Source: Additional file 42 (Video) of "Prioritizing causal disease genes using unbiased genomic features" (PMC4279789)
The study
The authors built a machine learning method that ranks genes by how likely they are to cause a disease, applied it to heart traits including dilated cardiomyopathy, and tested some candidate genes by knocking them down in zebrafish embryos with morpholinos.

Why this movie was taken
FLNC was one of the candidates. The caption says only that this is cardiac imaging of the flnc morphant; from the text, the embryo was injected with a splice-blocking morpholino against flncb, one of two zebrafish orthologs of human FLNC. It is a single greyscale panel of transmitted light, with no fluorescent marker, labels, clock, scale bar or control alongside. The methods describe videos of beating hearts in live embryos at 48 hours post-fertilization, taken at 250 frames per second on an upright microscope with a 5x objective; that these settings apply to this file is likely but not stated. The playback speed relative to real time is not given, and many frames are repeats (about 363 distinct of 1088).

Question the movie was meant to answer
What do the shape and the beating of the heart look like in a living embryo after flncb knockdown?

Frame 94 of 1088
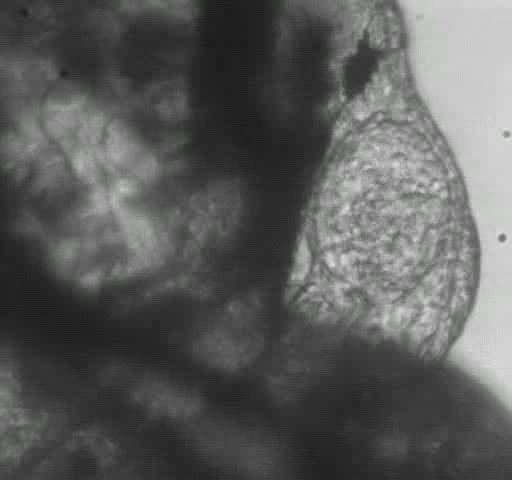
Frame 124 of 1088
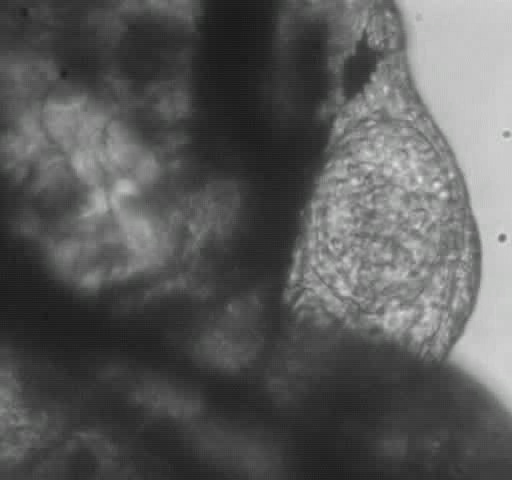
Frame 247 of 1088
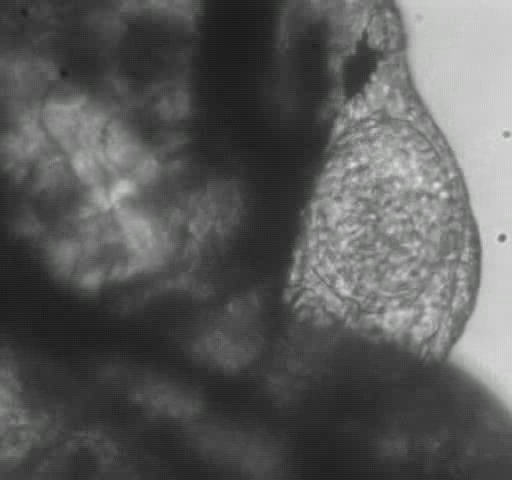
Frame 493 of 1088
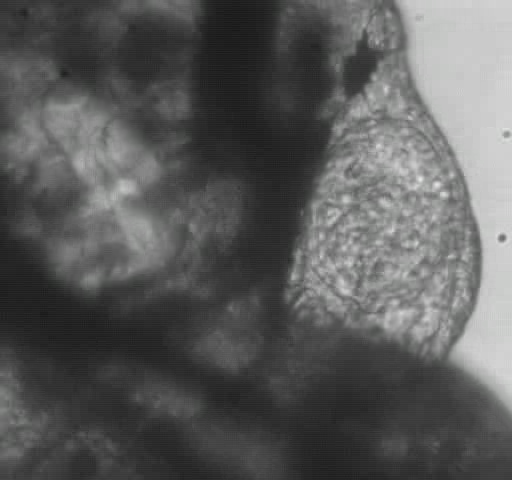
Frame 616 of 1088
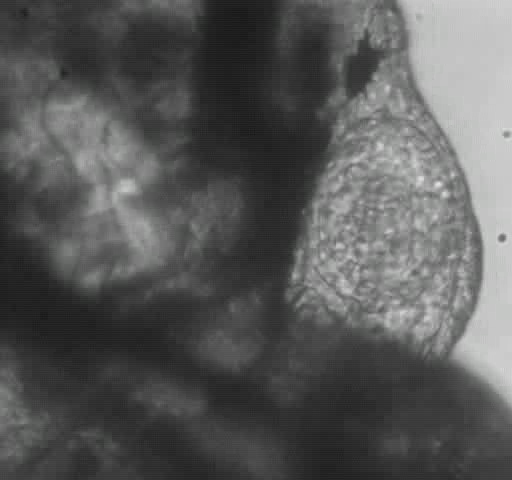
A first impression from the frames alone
Filling comes mostly right after the squeeze, then plateaus, which is unexpected for an embryonic ventricle. The chamber starts re-expanding from its head side while the crescent is still wide, refills in about a third of the cycle, and then stays broad for nearly half of it with only slow drift and a small quickening before the next squeeze. In embryonic zebrafish, ventricular filling is generally thought to depend strongly on atrial contraction late in the cycle. Prompt early filling could mean strong elastic recoil, backflow through an immature arterial or atrioventricular opening, or that this chamber is really an atrium receiving blood while the ventricle contracts. Because blood both leaves toward the head and returns from there, backflow is a serious alternative. Altered wall stiffness after flncb knockdown is possible but untested.

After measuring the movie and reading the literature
Heart chamber refills right after each squeeze
In one gene-knockdown fish embryo the big heart chamber refilled mostly straight after it squeezed in 8 of 8 beats, with blood spreading from its head end; the authors already describe a swollen atrium with backflow in this movie, and early filling is a recognised phase of the embryonic fish heartbeat.

The timing holds; its meaning does not go beyond what is known. Said first: there is no control movie, no chamber marker and no pressure, and my attempt to read flow direction in the neck failed although its positive control worked. So chamber identity, backflow, recoil and stiffness remain untested here.

What is seen, in one embryo: beats are very regular, 123.4 file frames. In 8 of 8 complete beats the bottom wall regains 88-98% of its excursion by phase 46, a little over a third of the cycle after the crescent appears, and the chamber then stays broad for almost half the cycle. The head side of the left wall returns first, at phase 21 against 42 further down, though the lowest site breaks the order slightly. Blood texture spreads from near the head end towards the yolk; motion in the mid chamber is 28-34 px per beat early, 8-10 in the plateau and 2-4 in the late quickening. The quickening occurs in 8 of 8 beats but hardly enlarges the chamber: the late wall bulge is at most 1.5 px at one site and nil at another.

The quickening coincides with a constriction of the head end, after which contraction proceeds to the yolk end in 8 of 8 beats. In separate columns the order held in 8, 6 and 5 of 8 beats; the last is a noisy column. Left-wall brightness, which does not rely on flow, agrees.

The source text describes this file as showing atrial distention and backflow upon contraction. Refill of an atrium while the ventricle contracts would look like this, so 'unexpected for a ventricle' may simply concern the wrong chamber. The contraction order speaks against an atrium and for a ventricle that opens towards the head, with a small bolus before the squeeze. I give the atrium with backflow about 45%, the ventricle with ordinary early filling about 40%, and outflow return about 10%.

Neither main reading is new. The nearest opened paper names an early filling wave as well as an atrial wave in zebrafish embryos, and finds reversing flow for about 35% of the cycle in controls; two others agree that reverse flow belongs to early stages. Figure 5 shows no filling trace. What is left is a number from one morphant. Reversed contraction of a true atrium is the one open novelty; I rate it 6%.

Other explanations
(1) Ventricle with its openings at the head end; refill is the ordinary early (E) phase and the late bolus a small atrial (A) phase (about 40%). FOR: a head-end constriction and small yolkward bolus precede the main squeeze in 8/8 beats; PMC2773122 uses these E and A terms for zebrafish embryos. AGAINST: late wall bulge is near zero at one site and inconsistent at the other; the authors name a distended atrium. UNTESTED: chamber marker.
(2) Return from the outflow tract into a ventricle (about 10%). FOR: refill from the head side. AGAINST: outlet not identified; neck flow direction unresolved.
(3) Changed wall stiffness or recoil after flncb knockdown: cannot be tested here (no control, no pressure, one embryo); under 5% as something this movie can show.
(4) Artefact (under 5% for refill timing): the timing repeats in 8/8 beats in walls and in blood; 8 near-duplicate neighbouring pairs remain. A second chamber overlapping the top remains possible and would undercut the contraction order, not the refill.

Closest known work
Nearest: PMC2773122 (opened), zebrafish embryos at 36-58 hpf: reversing flow at the atrioventricular canal takes about 35% of the cycle in controls, and it names an E wave (early diastolic filling due to ventricular suction) and an A wave. Same: prompt early filling and to-and-fro flow occur at this age. Differs: no flnc; canal flow measured directly. What is left as new is only the number: 88-98% of wall excursion regained by phase 46 in this one morphant, without a control.
PMC4279789 (source, opened): backflow and distended atrium in this same movie; no timing.
PMC3751826 (opened, passages): regurgitation at the atrioventricular canal, diminishing with looping; no flnc.
PMC8779957 (opened, passages): retrograde flow normally occurs at about 36-72 hpf and rises with afterload; no flnc.
Searches on flnc in zebrafish heart gave only abstracts, none reporting this.

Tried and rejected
Neck flow direction by vertical correlation: zero shift at nearly all phases although imposed +/-6 px shifts were recovered, so fixed tissue dominates and direction is unresolved. Yolk-corner inflow: activity peaks with the squeeze and looks like pulled tissue; no inflow during filling. Deep tissue on the left as a second chamber: only weak change. Crescent area as a volume proxy: vanishes when the chamber is full; used for phase only. Late wall bulge as an atrial kick: inconsistent between sites. Right-wall tracking: switched edges in two beats, not relied on. Absolute heart rate: not derived, playback and sampling uncertain.

